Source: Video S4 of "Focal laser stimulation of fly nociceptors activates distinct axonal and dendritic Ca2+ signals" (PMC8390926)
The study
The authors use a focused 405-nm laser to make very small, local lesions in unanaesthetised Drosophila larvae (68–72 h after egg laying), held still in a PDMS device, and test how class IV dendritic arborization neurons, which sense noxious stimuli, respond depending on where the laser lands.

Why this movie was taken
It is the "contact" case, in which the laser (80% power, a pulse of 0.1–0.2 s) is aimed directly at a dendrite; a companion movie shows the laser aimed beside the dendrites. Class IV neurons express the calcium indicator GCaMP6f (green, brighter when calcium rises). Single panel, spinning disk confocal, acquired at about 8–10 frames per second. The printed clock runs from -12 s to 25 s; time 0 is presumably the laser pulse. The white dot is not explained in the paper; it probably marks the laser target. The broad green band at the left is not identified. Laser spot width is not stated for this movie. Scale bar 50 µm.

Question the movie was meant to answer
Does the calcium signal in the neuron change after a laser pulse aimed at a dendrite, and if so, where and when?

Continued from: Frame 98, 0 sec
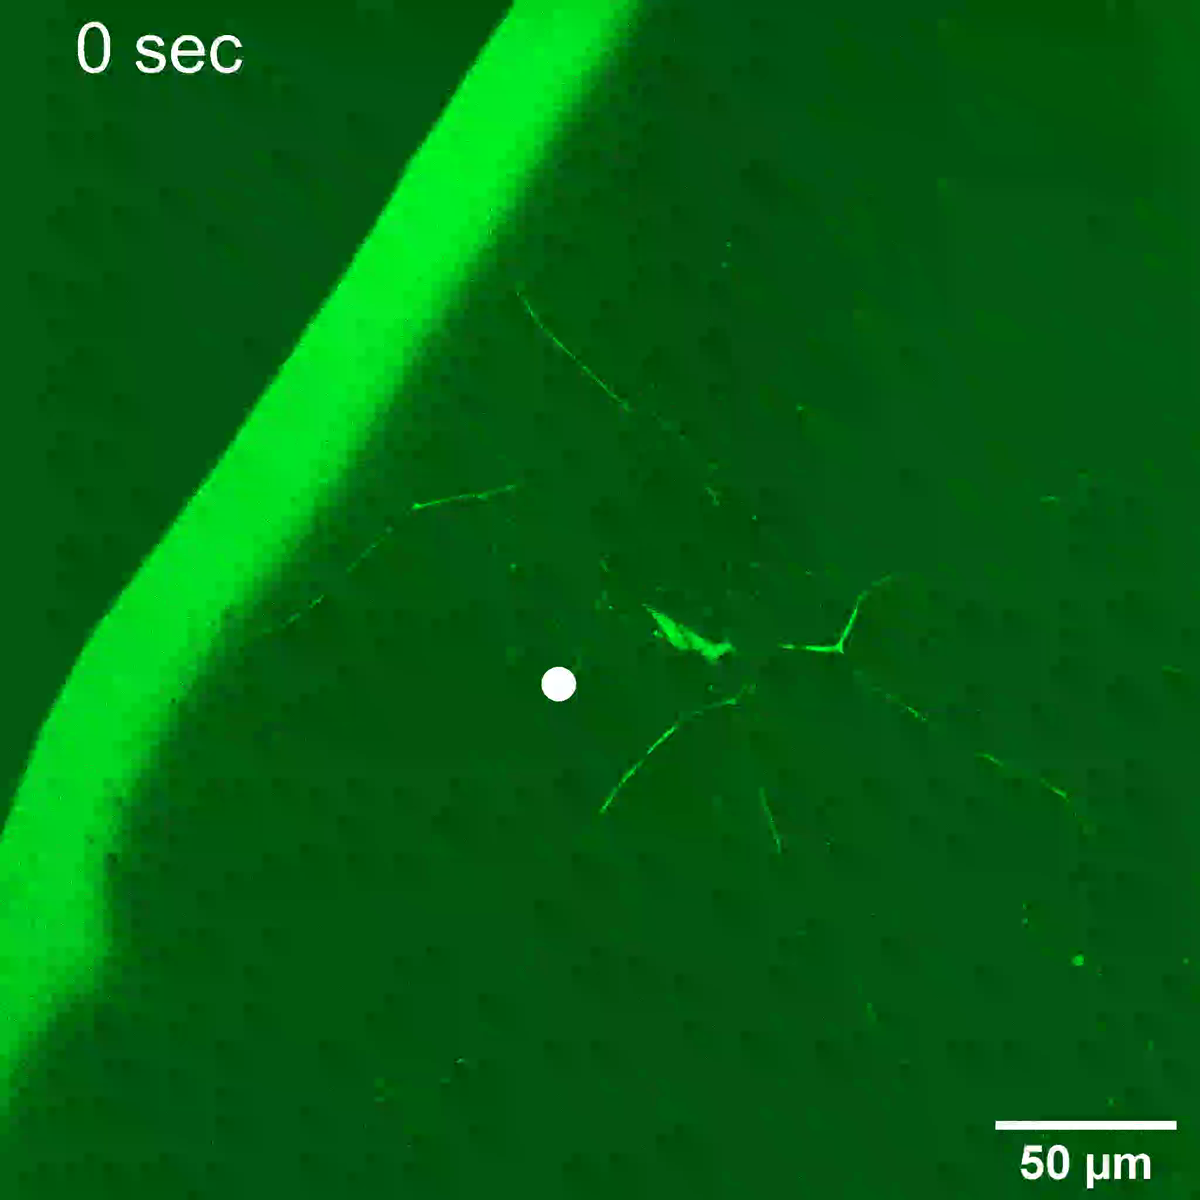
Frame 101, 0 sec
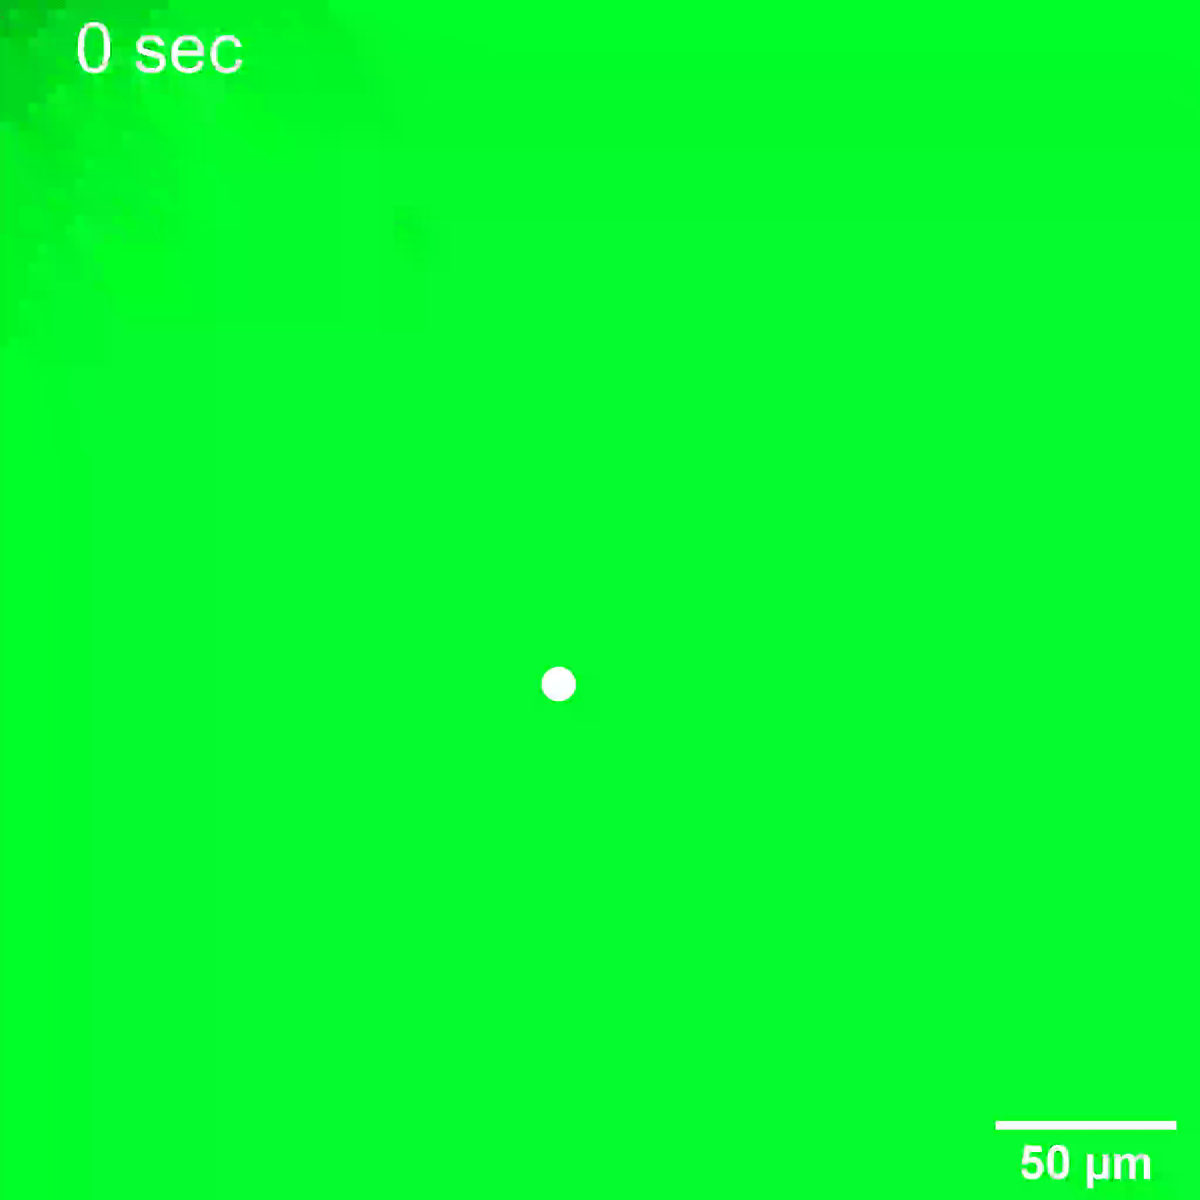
The 405-nm pulse is almost certainly reaching the larva now, so this is when the dendrite is being injured. The cell's response can't be read, because signal saturates nearly the whole field, including the region beyond the body edge where there is no neuron. GCaMP6f in one arbor could not produce that, so this is laser light and the fluorescence it excites flooding the camera, not a calcium wave.

Beneath the glare, absorbed violet light is probably heating the tissue around its focus and generating reactive oxygen species. If the membrane tears, calcium would run down its steep gradient into the dendrite, while light- or oxidant-sensitive channels could depolarize it even without a tear. Neither is visible here, nor is the exact point of damage.

The flash settles the earlier uncertainty: the previous frame most likely preceded the pulse, making it the last resting baseline. The earliest calcium rise may be lost in the glare.

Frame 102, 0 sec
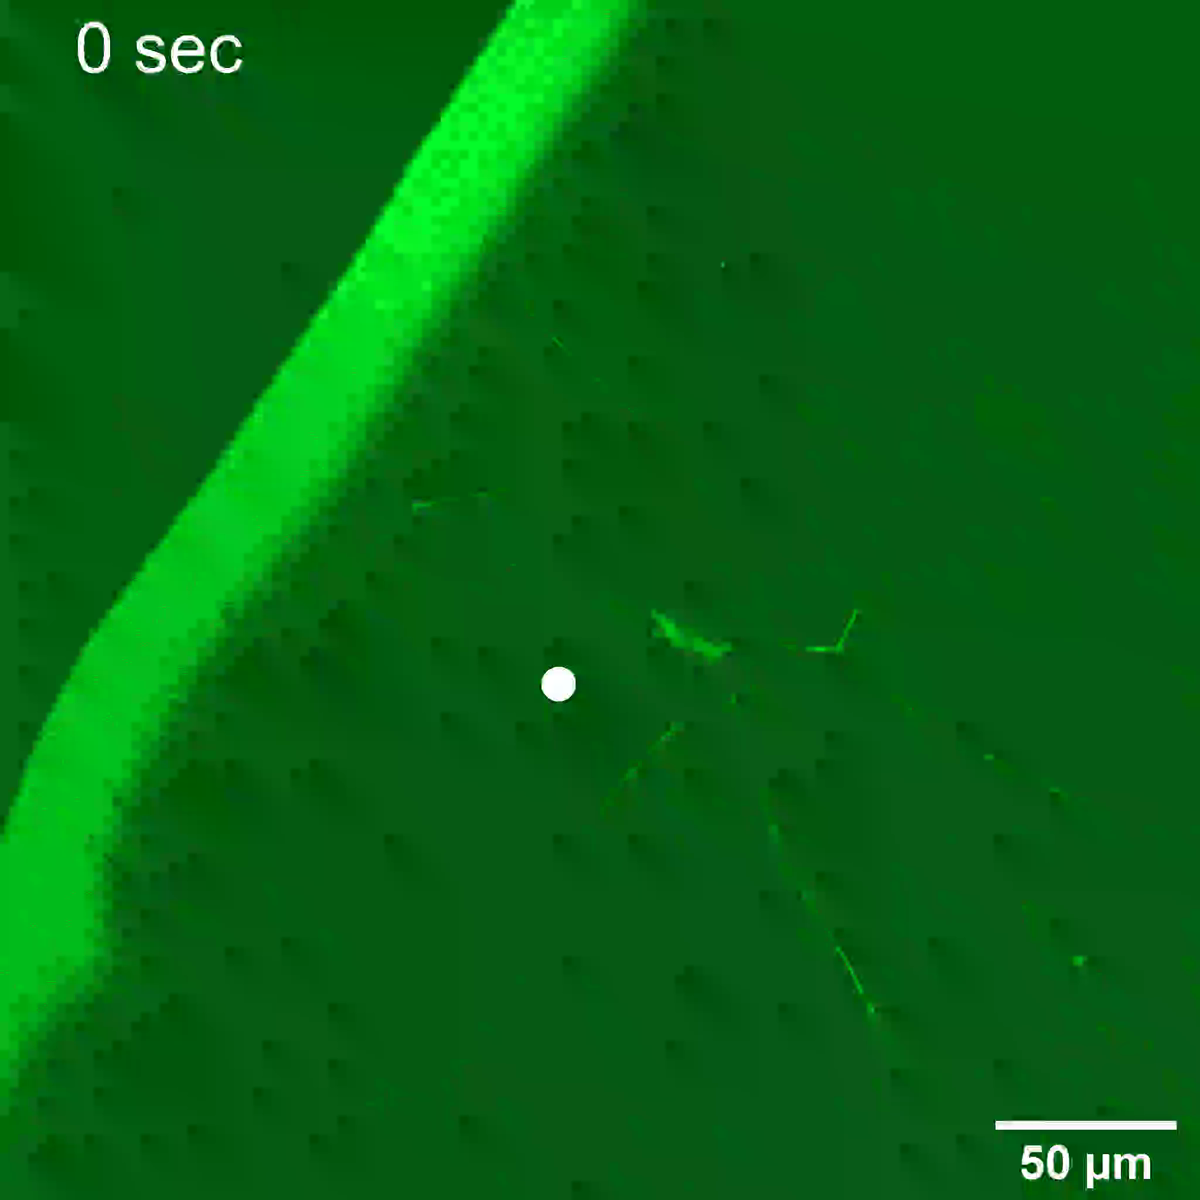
The neuron's first visible calcium rise is in what is probably its axon, about 0.1 s after the flash. This straight, unbranched process leaves the base of the soma away from the target, and its outer 50–60 µm, almost invisible at rest, now stands out, reaching roughly 100 µm from the soma. A rise this early and this far from the wound suggests that the injury has already depolarized the cell enough to fire action potentials, which would open voltage-gated calcium channels along the axon, though GCaMP6f does not show the spikes themselves. In the companion movie of the same neuron, with the laser aimed beside the dendrites, only this process clearly brightens, which supports calling it the axon. A later study, discussing focal laser stimulation, likewise infers that class IV axons can be activated at a lower threshold than dendrites (PMC9678358).

The soma and a few thick dendrite bases have reappeared, but no brighter than at rest, and the targeted branch cannot be seen. Image detail lost after the flash dims them, so a modest dendritic rise could be missed; still, the axon shows through the same loss, so a dendritic rise as strong as the axon's has probably not happened yet.

The soma remains about 40 µm from the target mark, so no body-wall contraction is visible. The glare's quick disappearance supports reading it as laser light rather than calcium.

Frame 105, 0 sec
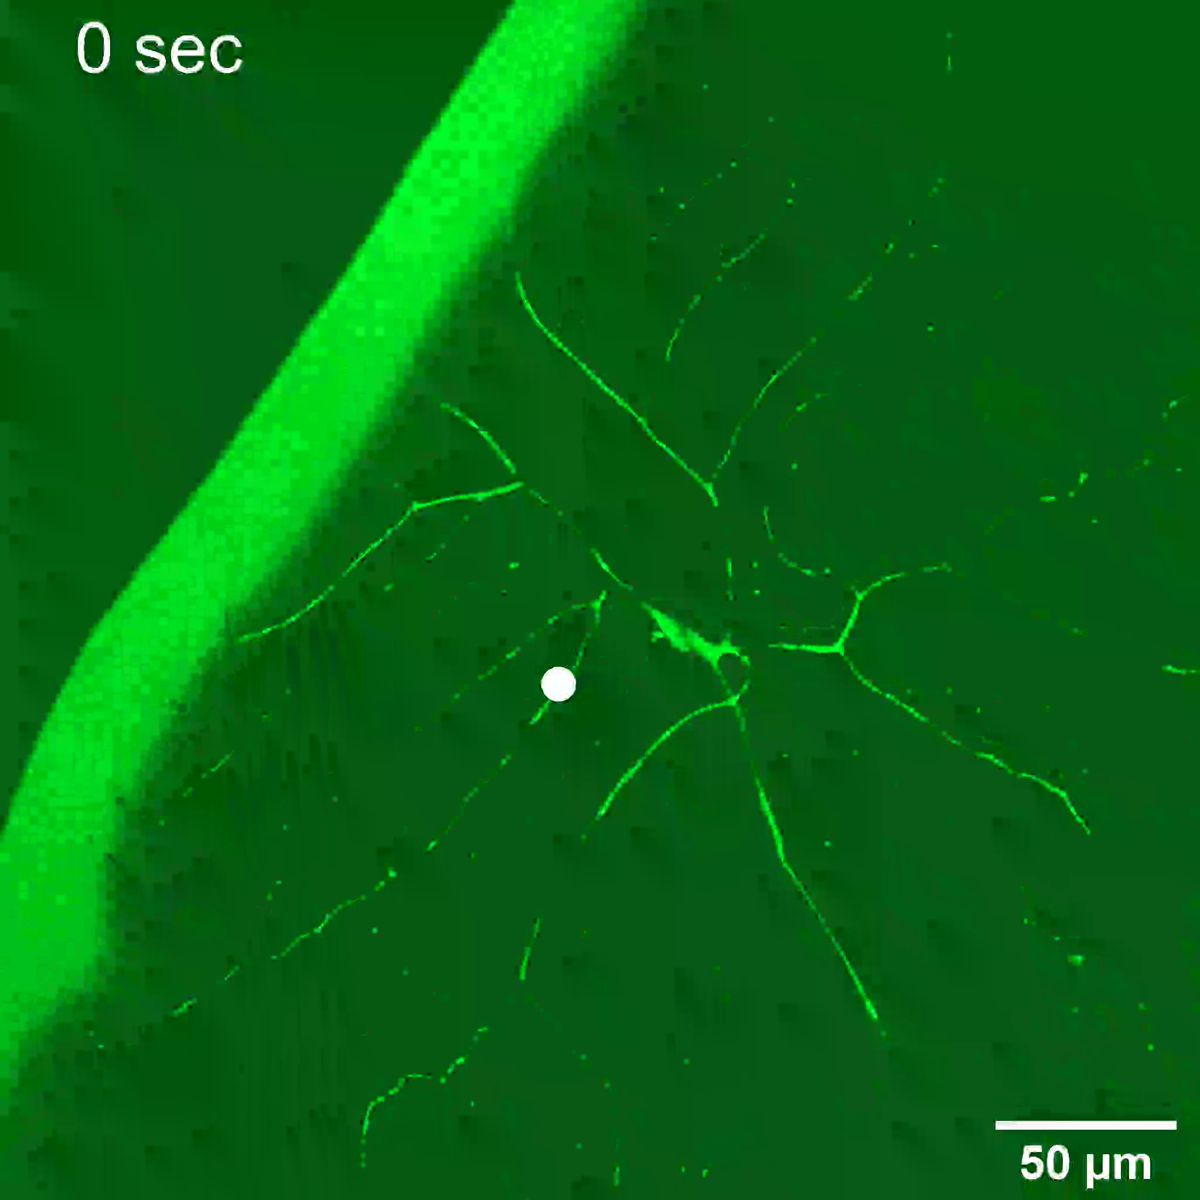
Calcium has now risen in dendrites on every side of the soma, about half a second after the flash and some 0.3–0.4 s after the probable axon. The thick upper dendrites are several times brighter than at rest, thin branches that were invisible emerge, and the soma brightens by about half. Dendrites far beyond the soma rise in the same step as those near the target. Calcium diffusing from a wound would take many seconds to cross 100 µm, so depolarization has probably opened voltage-gated channels throughout the dendrites. The delay after the axon suggests that dendrites need stronger or longer depolarization than the axon does.

Some of the faintest detail is the image recovering after the flash, and this may sharpen the step and make the delay approximate. Recovery alone is not enough: after the same glare in the companion movie, aimed beside the dendrites, this neuron's dendrites stay at their resting level.

The thin targeted branch can be followed on both sides of the mark, with no head start and no local hotspot. Its distal part is broken, but so are uninjured branches, so severing is not shown. The soma and branch points have not moved.

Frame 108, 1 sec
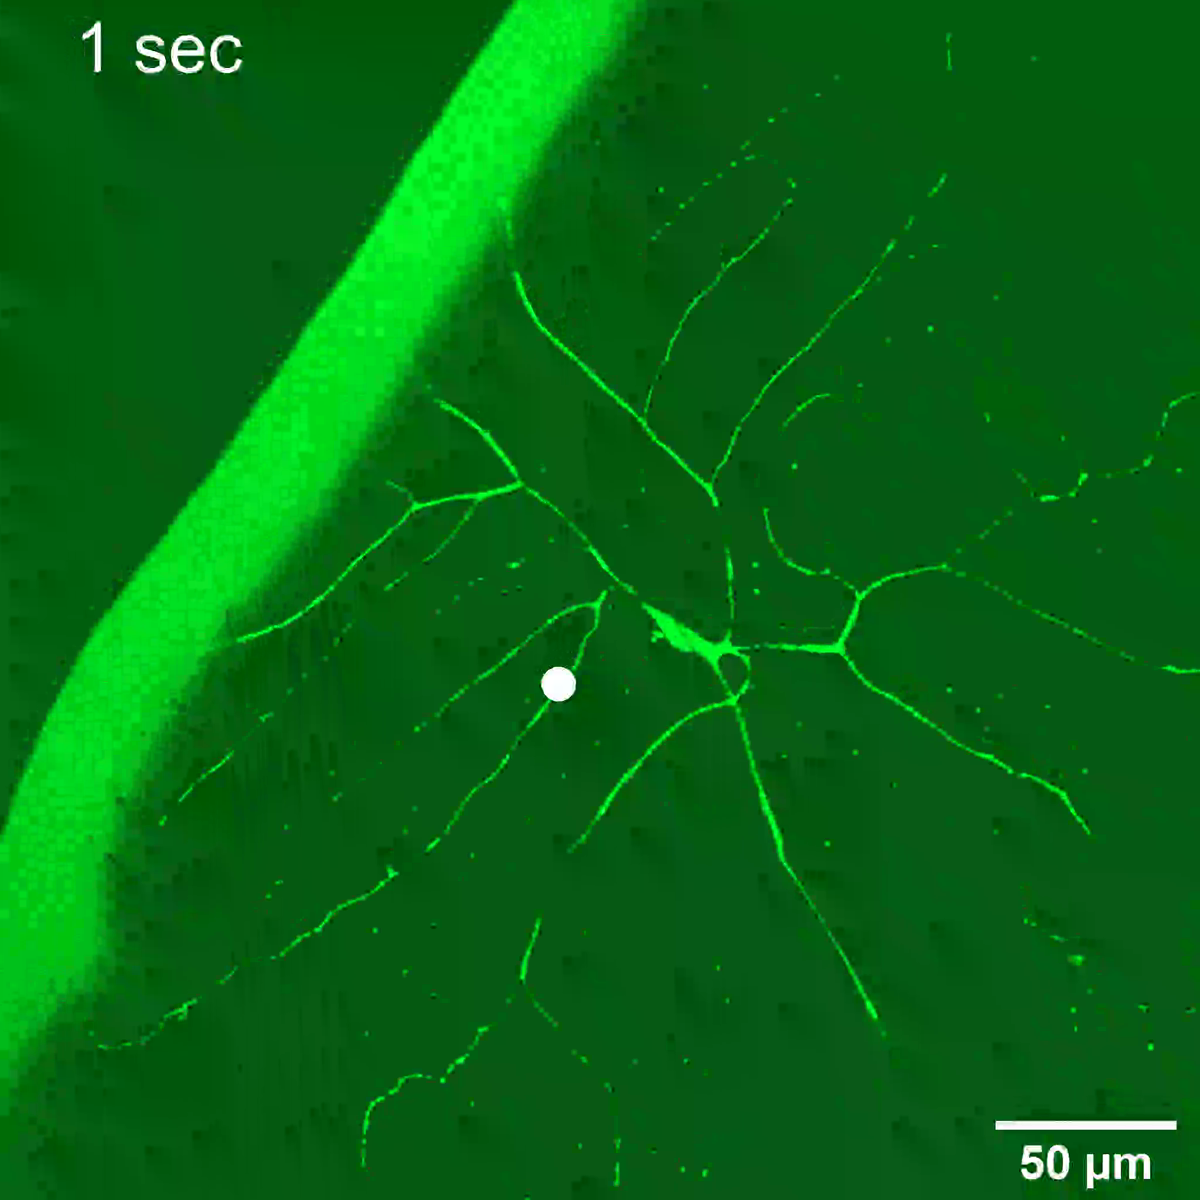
The class IV neuron's calcium response is still building across the whole arbor, about 0.9 s after the flash. Over the last few tenths of a second main dendrites on every side become brighter and more continuous, fine distal branches join up and the soma reaches nearly twice its resting signal, while the probable axon, which rose first, gains little more. The body-edge band and background change little, so recovered image detail can explain only part of this, mainly in the faintest branches.

No wave can be seen travelling outward from the target: branches beyond the soma brighten together with those beside the wound. This fits depolarization opening voltage-gated calcium channels throughout the dendrites better than calcium diffusing from the wound. In other work, noxious heat evokes such dendritic calcium entry through L-type channels (PMC4786431), and laser cuts to class IV dendrites raise calcium globally through L-type and T-type channels (PMC11379402).

The targeted branch brightens on both sides of the mark. This does not prove that it is still electrically connected, because a severed distal piece could also fill with calcium through its cut end.

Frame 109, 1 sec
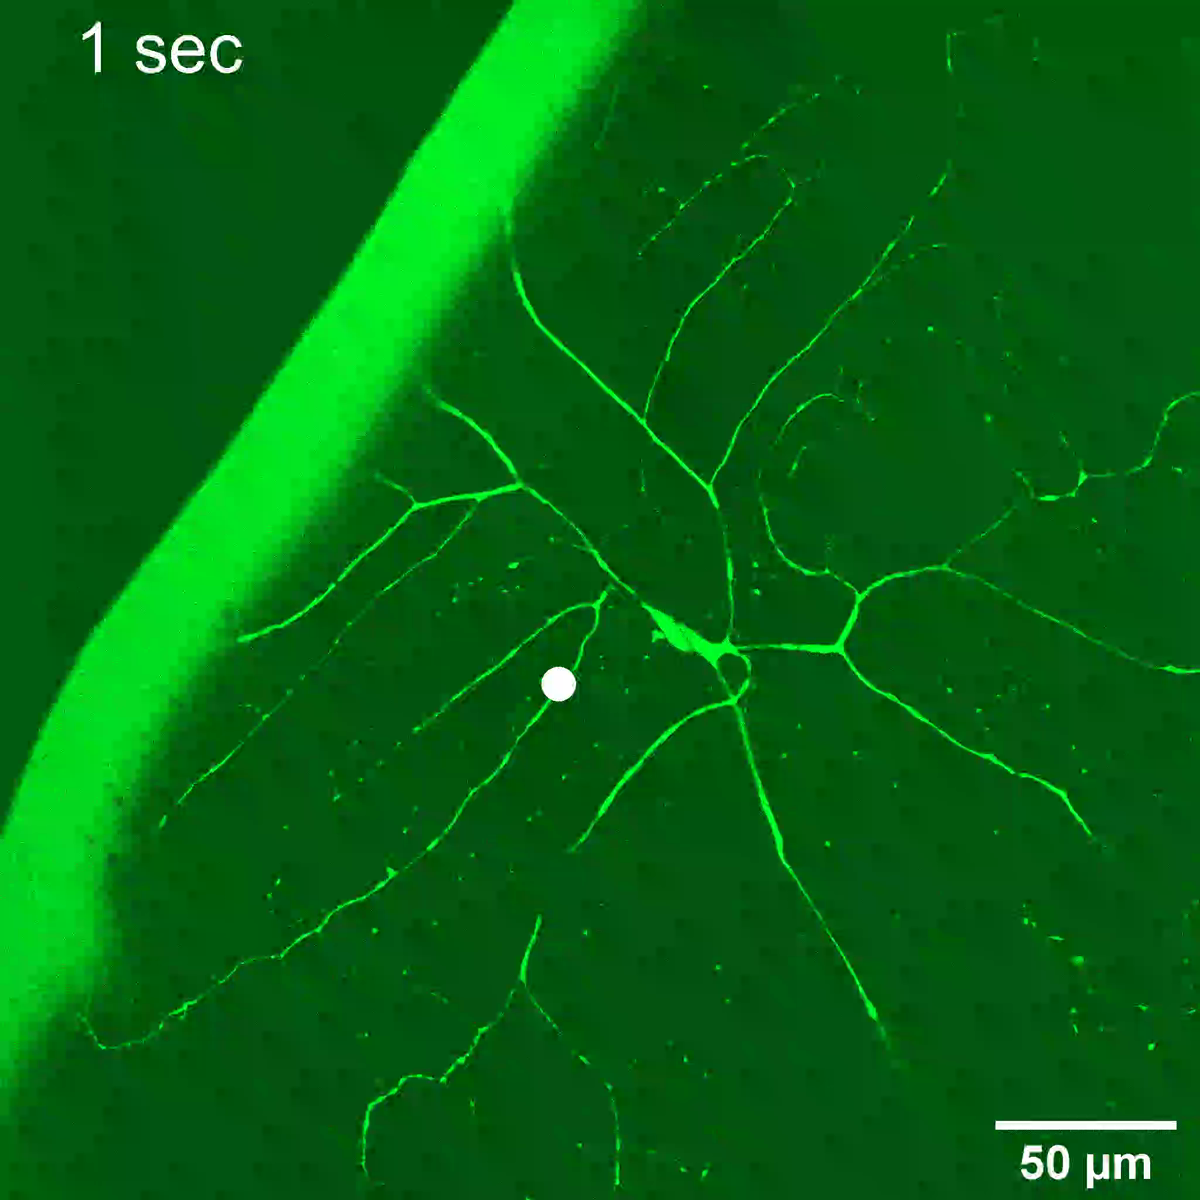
The class IV neuron is holding its calcium rise in both the arbor and the probable axon, with no sign yet of recovery. The soma and thick dendrite bases stay bright, and the main branches on all sides look at least as strong as before. Calcium entry, probably through voltage-gated channels, is therefore at least keeping pace with pumps and buffers, although slow GCaMP6f decay could also prolong the signal.

Many fine branches now join up, but the autofluorescent band becomes smoother and slightly brighter in the same step, so most of this is recovered image detail rather than fresh calcium spreading outward.

The targeted branch can be followed on both sides of the mark and for roughly 160 µm beyond it, without obvious swelling or fragmentation, so its earlier distal gaps were not breaks. Its distal part is no brighter than uninjured branches, which gives no support for uncontrolled influx there.

